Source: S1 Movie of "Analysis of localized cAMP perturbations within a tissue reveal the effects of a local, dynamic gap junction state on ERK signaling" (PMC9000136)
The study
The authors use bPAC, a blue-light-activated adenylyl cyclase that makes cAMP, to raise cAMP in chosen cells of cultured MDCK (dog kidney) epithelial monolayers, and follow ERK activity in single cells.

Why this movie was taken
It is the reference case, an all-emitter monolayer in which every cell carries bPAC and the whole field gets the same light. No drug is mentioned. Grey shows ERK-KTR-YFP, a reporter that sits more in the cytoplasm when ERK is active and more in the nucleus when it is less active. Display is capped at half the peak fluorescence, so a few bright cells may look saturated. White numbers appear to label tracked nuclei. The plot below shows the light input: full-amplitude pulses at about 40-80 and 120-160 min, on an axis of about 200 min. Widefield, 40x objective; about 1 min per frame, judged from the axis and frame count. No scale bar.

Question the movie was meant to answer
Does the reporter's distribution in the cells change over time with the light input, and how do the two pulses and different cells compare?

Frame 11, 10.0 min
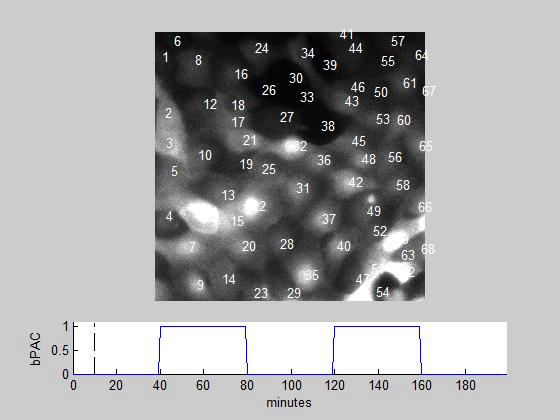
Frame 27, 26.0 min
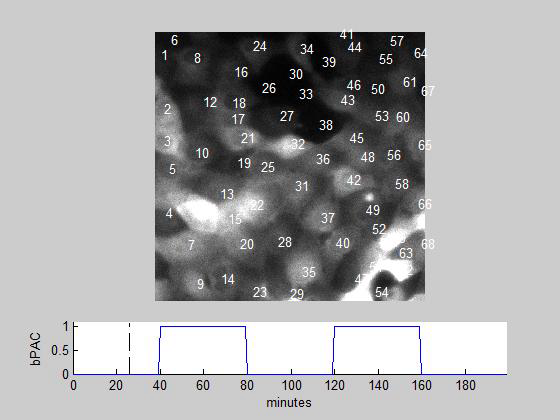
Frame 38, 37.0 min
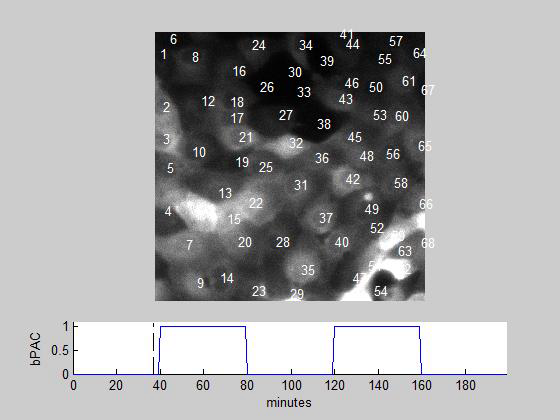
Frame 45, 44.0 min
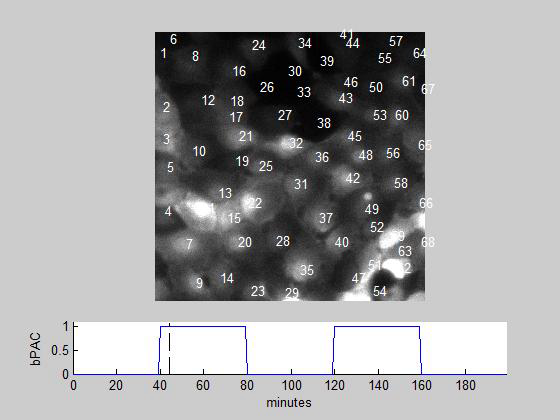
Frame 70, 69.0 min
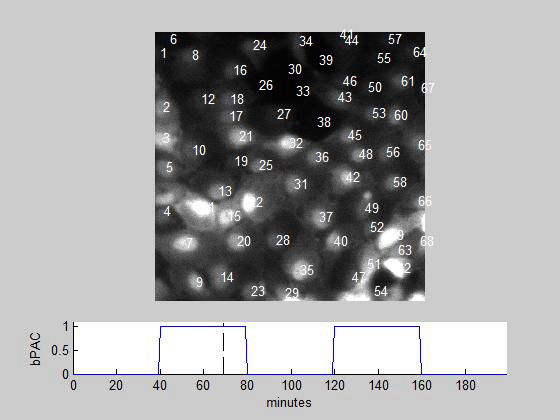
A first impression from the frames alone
Cell 22 releases late three times, including the unlit opening, and cell order repeats. Frames: after both pulses 28 and 31 are early and 17, 42, 59 and 22 late. At 94 min and again at 170-176 min, 22 keeps a bright centre while its bright neighbour 11 is largely even. In the opening release 22 still has a compact centre at 17 min, when 7 and 20 are nearly even, and evens by about 28-34 min. Inference: the rank may be a lasting cell property (bPAC level, phosphodiesterase activity, cell volume). The lateness of 22 in the opening hints that the opening state passes through the same slow step as the light response. Saturation and cell thickness remain alternatives for 22, but the unsaturated cells also repeat their order.

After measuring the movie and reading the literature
Each cell keeps its own recovery speed
After two identical light pulses the same kidney cells were fast or slow to send an ERK reporter back out of the nucleus (10 of the 11 slowest stayed among the slowest), but that order did not detectably match how they recovered in the opening minutes of the movie.

Every cell in this monolayer makes cAMP in blue light. cAMP lowers ERK activity and the reporter enters the nucleus; in the dark it leaves again. The first reader saw the same cells leave late each time, cell 22 above all, and proposed a lasting cell property that also governs the opening minutes.

What cannot be tested comes first. bPAC, cAMP and phosphodiesterase are not recorded per cell in this movie, so the cause is open. And the test that the opening claim needs came out against it.

The repeat after the two pulses holds. In 34 unsaturated cells, 10 of the 11 slowest and 11 of the 12 fastest kept their class and none flipped; rank correlation 0.94, and 0.92 after correcting for brightness, peak and amplitude. Stricter shape measures repeat less well: 0.69 for the tail, 0.55 for level-matched falls. Fast 28 and 31 and slow 17 and 42 are as described. The one other all-emitter movie gives 0.83 in 19 cells, 0.69 on its strictest variant.

The opening does not share the order. Only 4 of the 10 slowest cells after pulse 1 are slowest in the opening and 6 of 31 swap extremes; rho is 0.12, although the opening ranks itself at 0.77 when pixels are split. S2 agrees, with only 10 cells. A weak link is not excluded. Cell 22 is a single exception: its core is clipped for the first 20 minutes, but its rim is still late, 19.6 min against a median of 12.7. Cell 11, used as comparison, is clipped there too.

The paper explains the opening: light used to find cells had already excited bPAC. In 32 of 34 cells the signal rises before falling, as this predicts. The paper also says that a cell's response shape is similar across equal pulses and reads late turn-off as reporter saturation. In the figures opened (2, S1, S2, S5, S6, S10) no release times are ranked.

Rise speed and amplitude do not predict release, so a simple dose account is not favoured; PDE, ERK recovery or nuclear export are guesses. Brightness does correlate (0.49), so an optical share remains, and neighbours tend to be unlike (-0.48), which I cannot explain.

Verdict: a quantitative extension, in one movie with one partial replicate, of what the authors already state; the opening link is not supported across cells. Short and long pulses in the same cells, unclipped and with a bPAC channel, would settle it.

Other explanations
1. The opening and later releases share the same slow step (first reader): disfavoured, about 10%. Rho about 0.1 with opening reliability 0.77; S2 also about 0.1, n = 10. Not excluded: latent rho of 0.4 or less, or an uneven earlier light dose scrambling the order.
2. Clipping makes cell 22 look late in the opening: partly true; the rim still gives 19.6 min.
3. Fixed optical bias (blur from neighbours, thickness, reporter level) makes the order repeat: about 12%. For: brightness rho 0.49; split-pixel tests cannot exclude shared bias. Against: nuclear-only 0.94, partial 0.92, and the opening, with the same geometry, does not share the order.
4. Reporter saturation delays release (S1 Text, S1E-F Fig): may contribute; 85% delay repeats at 0.72, peak correlates 0.35. Against it alone: the tail repeats at 0.69.
5. Neighbourhood through gap junctions: no positive clustering; neighbour correlation is -0.48, in fact nearly significant in the negative direction (one-sided p 0.97 for positive), and I have no explanation for that.

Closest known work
Nearest, opened: PMC9000136, the source itself. Same: equal pulses give similar response shape within a cell, and the opening is explained. Left as new: the numeric rank of release speed (0.94, n = 34), its independence from rise and amplitude, and its absence in the opening.
PMC12247869 (passages opened): ERK-KTR under repeated optogenetic pulses, with cell-to-cell differences in information rate; optoFGFR raises ERK; no release rank seen. Its reference list names Topolewski 2022, on phenotypic variability rather than noise in IFN-gamma/oncostatin M signalling (title only).
PMC7889133 (passages opened): uses cell-to-cell variability to infer signalling motifs in yeast; no cAMP/ERK release order.
PMC6968872 (passages opened): repeated light responses in HEK cells, a falling response rather than a stable rank.
PMC4670727 (abstract only): varied ERK dynamics and pulsed growth factor.

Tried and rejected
Cannot be run: correlation with bPAC or PDE level (no such channel), unclipped data, more than two equal pulses. Run and against the first reader: opening rank in S1 and S2. Cells 11, 22, 32 and 59 were dropped for clipping. A registration that included the plot border was redone with a tighter crop. 90-35% level matching is biased by the round early peak, so 70-30% and exponential tails were added. S2 was redone by tracking score after the first pass kept poor tracks; nuclear-only drops to 0.69 there. My earlier statement that the S2 opening was too weak to rank is replaced: 10 cells could be ranked and show no match. Rim values for cells 11 and 59 are unreliable. A check failed on syntax, rerun as a check.

